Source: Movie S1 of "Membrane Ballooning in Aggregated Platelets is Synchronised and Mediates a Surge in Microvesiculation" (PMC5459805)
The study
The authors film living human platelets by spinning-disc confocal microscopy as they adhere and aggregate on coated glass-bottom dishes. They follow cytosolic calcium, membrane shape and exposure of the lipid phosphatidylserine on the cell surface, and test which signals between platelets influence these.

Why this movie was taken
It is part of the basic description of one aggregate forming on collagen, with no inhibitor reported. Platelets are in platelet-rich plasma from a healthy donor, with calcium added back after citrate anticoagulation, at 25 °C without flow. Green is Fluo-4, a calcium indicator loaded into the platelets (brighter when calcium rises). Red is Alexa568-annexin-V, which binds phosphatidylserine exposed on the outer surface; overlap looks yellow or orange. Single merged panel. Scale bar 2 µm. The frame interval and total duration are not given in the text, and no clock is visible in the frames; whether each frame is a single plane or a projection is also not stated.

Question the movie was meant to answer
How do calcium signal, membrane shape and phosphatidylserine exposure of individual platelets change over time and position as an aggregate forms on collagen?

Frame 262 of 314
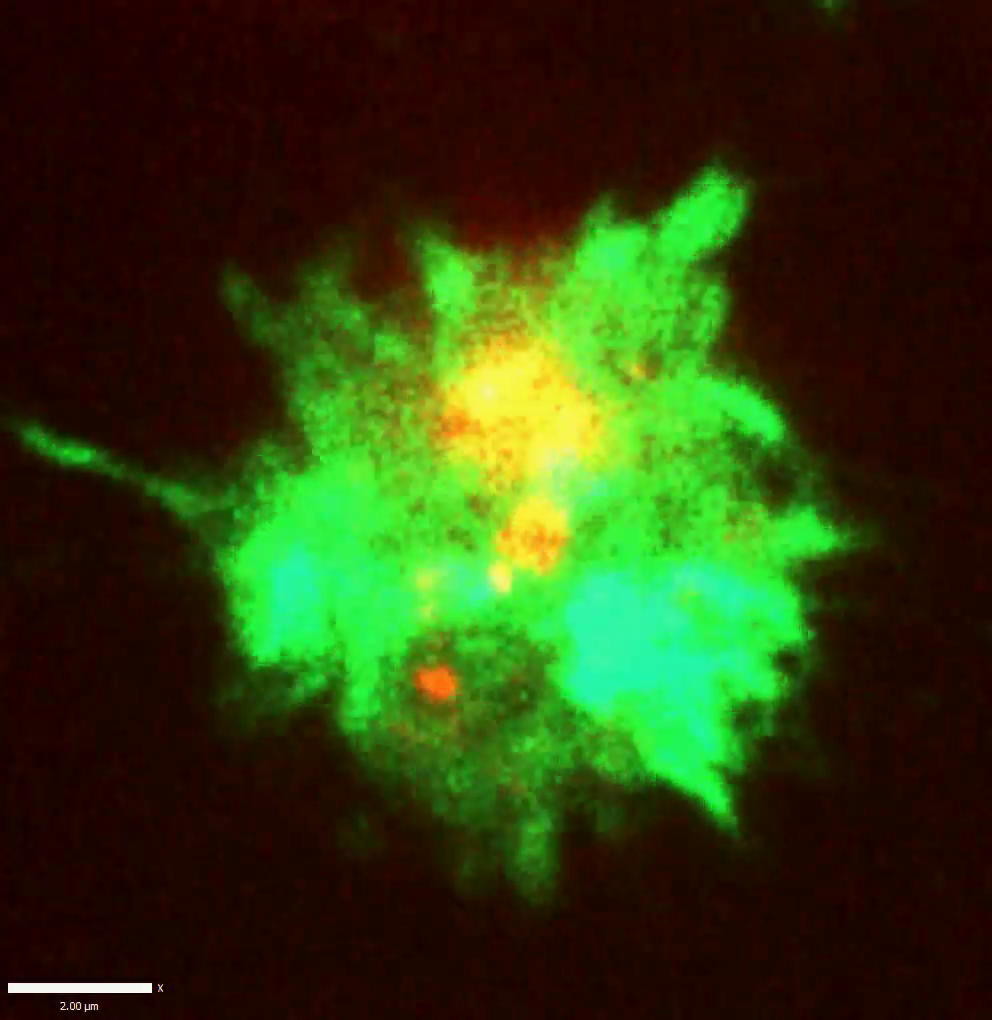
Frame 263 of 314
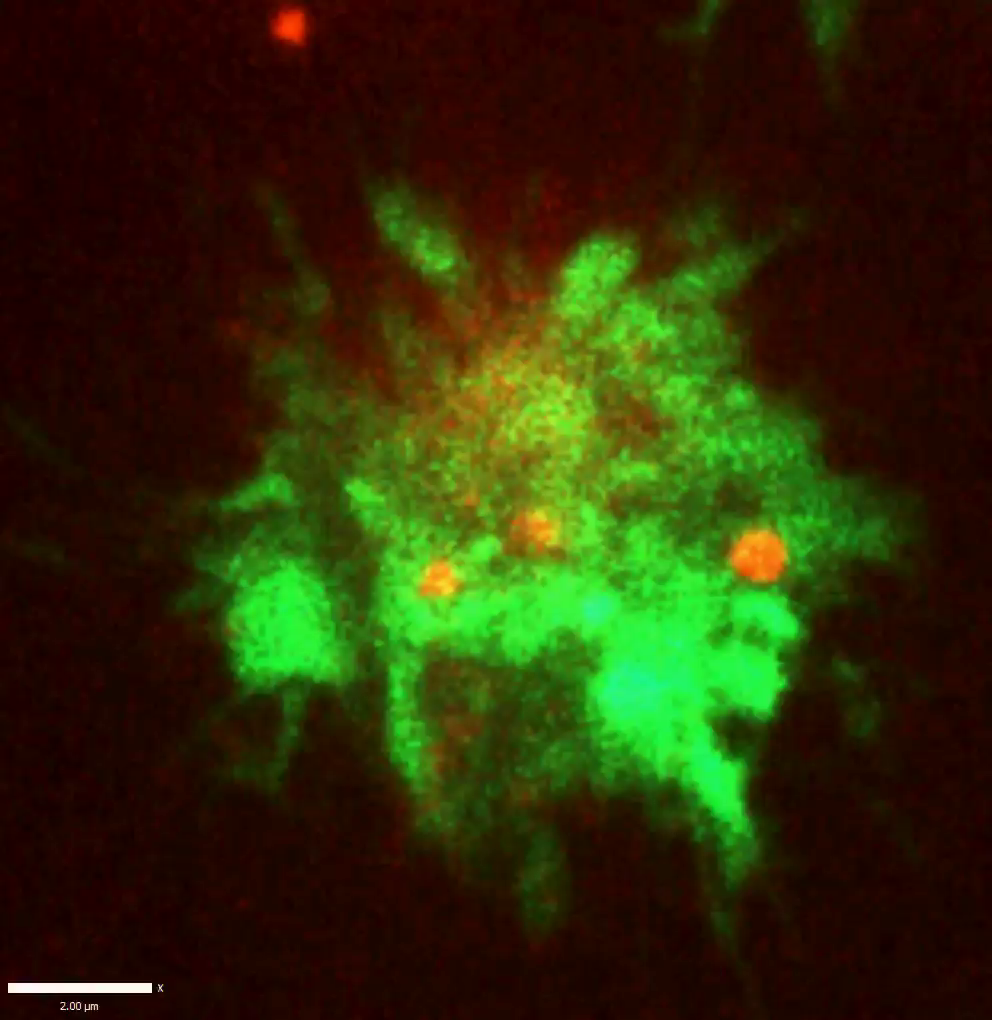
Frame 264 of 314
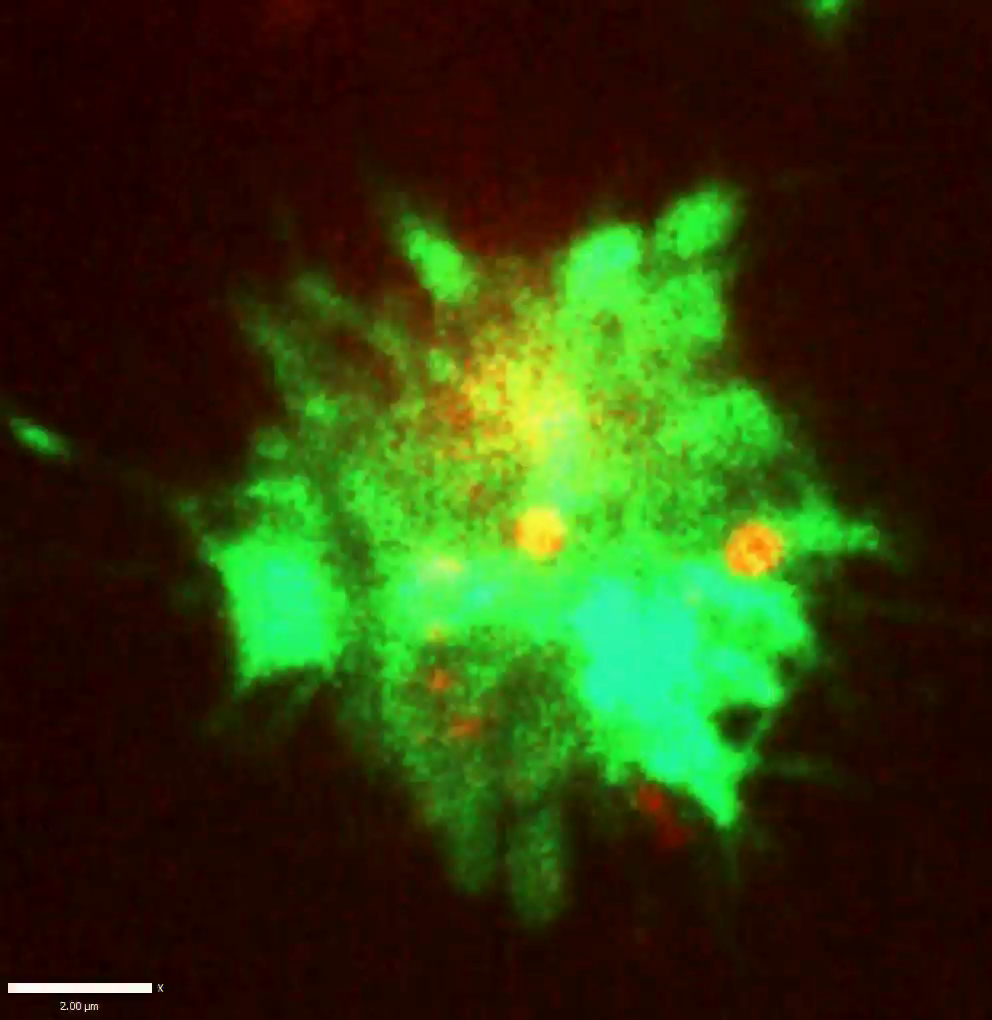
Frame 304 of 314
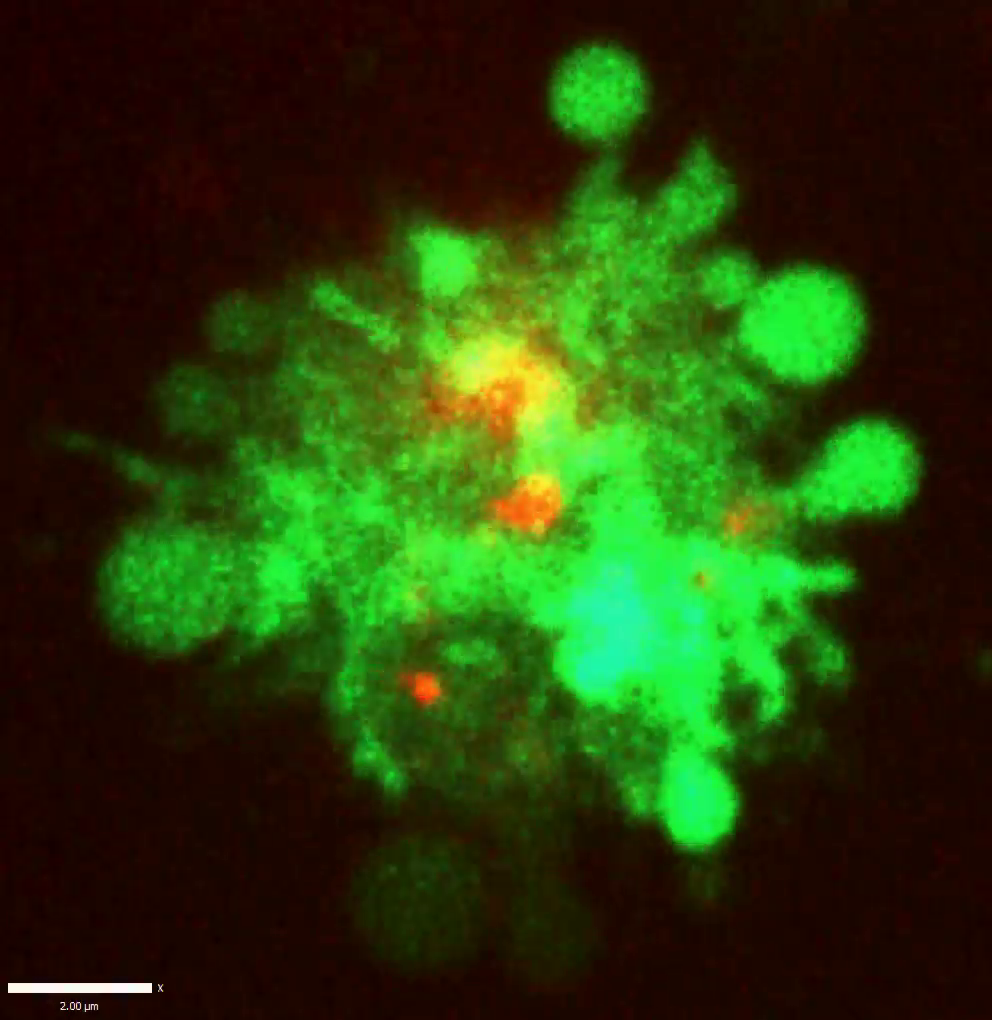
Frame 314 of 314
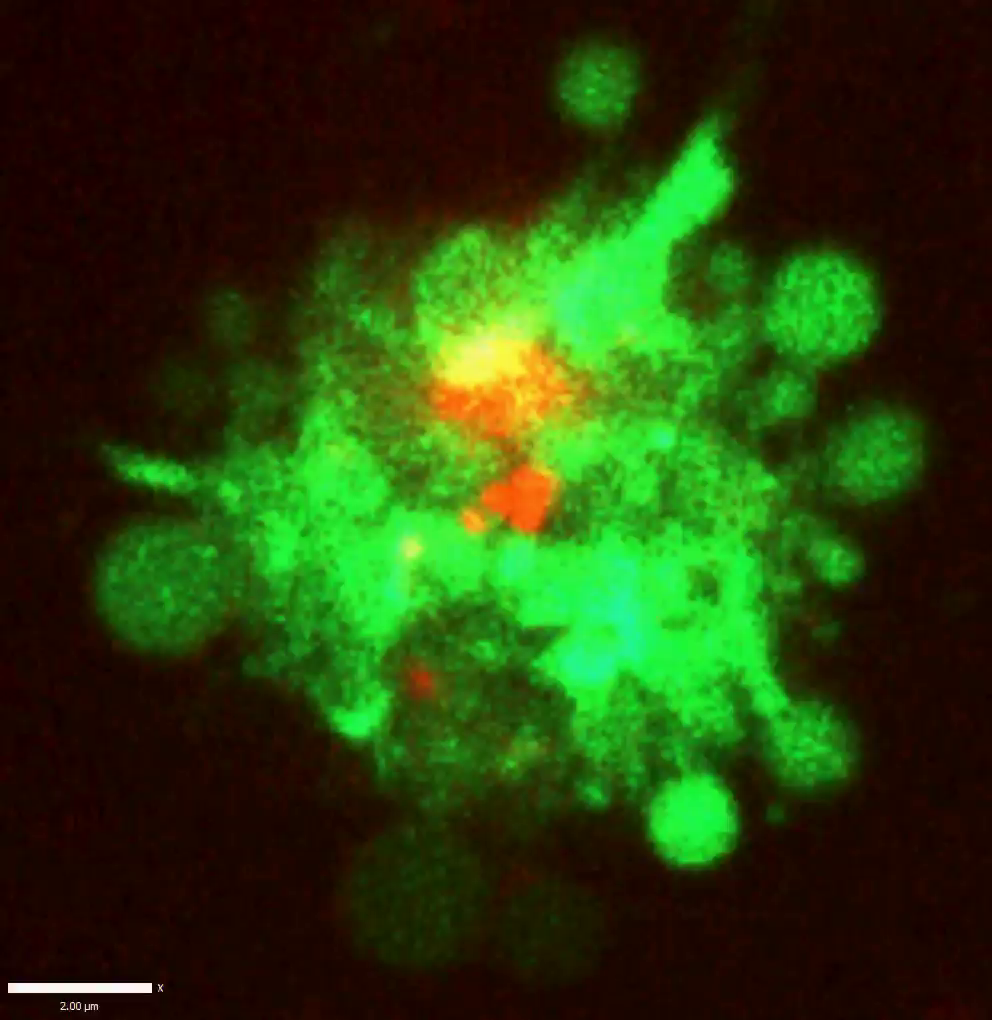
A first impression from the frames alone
Swelling and phosphatidylserine exposure occupy different places: unlabelled balloons at the rim, annexin-V inside. Ballooning is usually linked to the procoagulant, phosphatidylserine-exposing state. Here several balloons up to about 1.9 µm wide have no visible annexin-V rim, although they have the freest access to the probe, while the broad annexin-V patch stays over the upper junction and does not visibly balloon in this plane. Limited access is therefore a poor explanation for the unlabelled balloons. Inference: swelling may precede scrambling, or the two programmes may be separable and depend on position. The movie ends before late labelling could be excluded.

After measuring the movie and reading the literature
Fresh rim balloons show no clear annexin-V
In one filmed clot, platelets at the edge swelled into balloons on which no clear surface phosphatidylserine could be detected for the minute or two before the film ended, while the clot's core was labelled; whether the balloons were labelled later is untested.

The deciding test cannot be run: the film stops one to two minutes after the balloons form, no other movie shows annexin-V, and no scramblase or channel was blocked. What follows concerns seven balloons on one aggregate.

At the border of this collagen-anchored aggregate, platelets inflate into balloons 1.15-1.8 µm wide, with the five timed ones half-formed at frames 287-297. On 6 of 7 the rim red does not rise above the same pixels before ballooning. On 1 of 7, the top balloon, it rises by about 3 levels from frame 303, below the detection limit, and may be noise or very weak label. The negative is meaningful: artificial rings of 10 levels survive recompression on 7 of 7 balloons, although 5-level rings are borderline, and a free phosphatidylserine-positive body gave +136. Red spots are readable over bright Fluo-4. The core stays strongly labelled. The observation therefore holds, and masking by green or poor access explains it badly.

The wider interpretation does not follow. If the film's red step is the one in Fig. 2B-i, each timed balloon is watched for about 1-1.6 minutes (inference) with low annexin-V. Elsewhere the paper shows annexin-V on balloons: at another aggregate's edge, after flow, and one hour after thrombin. Its annexin-V-positive vesicle surge also starts some minutes after ballooning. Simple lag is the best explanation, though not shown. Separable programmes remain possible: mouse platelets lacking aquaporin-1 balloon normally with less exposure, whereas Scott platelets lose both. Whether the core patch balloons cannot be judged.

A side result limits use of this film. From frame 255 to 256 red rises 2.7-2.9-fold at all eight radii, empty medium included, with green unchanged. The cause is unknown; it is not a local wave of exposure. Fig. 2B-i contains a matching vertical step, and in my approximate zones medium steps as much as the outer zone. For this aggregate, the plotted outer rise is thus not independent evidence of rim exposure. I cannot say whether other aggregates in the statistics are affected.

Core-first exposure followed by rim ballooning is the source paper's own finding, and its Fig. 2A shows these balloons without remarking on their lack of label. New here are only the per-balloon measurement and the red step. Longer, background-corrected imaging of individual balloons would settle the rest.

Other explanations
1. Separable programmes, rim balloons staying negative: about 15%. For: 6 of 7 show no rise; outer trace shows no later rise; AQP1 loss reduces PS exposure without reducing ballooning in mouse platelets. Against: Fig. 2C-i, 5A and 6D-F show labelled balloons, including thrombin-induced ones; Scott platelets lose both together; only 1-2 min seen. TMEM16F or channel blockade was not tested here.

2. Too little or depleted probe: about 10%. For: medium and core red both fall after frame 256; low dose. Against: the core stays bright. The cause of the red step is unknown, so free-probe level cannot be read from it.

3. Weak rim below detection (Fluo-4, scaling, codec): about 5%. For: the top balloon's +3. Against: 10-level rings recovered on 7 of 7; red not suppressed by green.

4. Poor probe access at the rim: very unlikely, as balloons protrude into medium (inference).

5. 'The core patch does not balloon': cannot be judged; it is saturated, overlain and altered by the red step. The authors believe core platelets balloon early.

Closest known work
Nearest: PMC5459805, the source paper (opened). Same aggregate; core-first PS exposure then rim ballooning is its stated finding. Differs: it says rim balloons then expose PS and shows labelled ones elsewhere. Left as new: only the per-balloon measurement that fresh rim balloons lack clear label, and the whole-field red step.

PMC6012506 (opened): AQP1-null mouse platelets balloon normally with reduced, delayed annexin-V; its legend gives phenotypes annexin-V + and - status. Swelling separable from full exposure, but in single mouse platelets with a deletion.

PMC3562181 (opened): cites intravital work with PS only in the thrombus centre; the passages read do not discuss balloons.

PMC5054341 (opened): Scott platelets fail in both PS exposure and ballooning; argues against full separation.

PMC10514327 (opened): treats ballooned platelets as the PS-exposing class; patient platelets can expose PS without ballooning.

PMC7472438 (opened): HAuCl4 reduces balloons and PS-rich caps together.

Agbani 2015 Circulation, the original ballooning paper: seen only as a reference, not opened.

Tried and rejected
Label hidden by Fluo-4: rejected by red-versus-green comparison and real red spots over green.
Label lost to compression: tested with injected rings and JPEG recompression; 10-level rings survive on 7 of 7, 5-level rings are borderline.
Red step at 256 as a wave of PS exposure: rejected, because empty medium steps equally.
Red step as cause of unlabelled balloons: rejected, because it precedes them and raises sensitivity.
Top balloon as labelled: not accepted and not excluded; +3 levels, one balloon.
Could not be run: later follow-up, TMEM16F or channel blockade, replication in S2-S4, raw unmerged red.

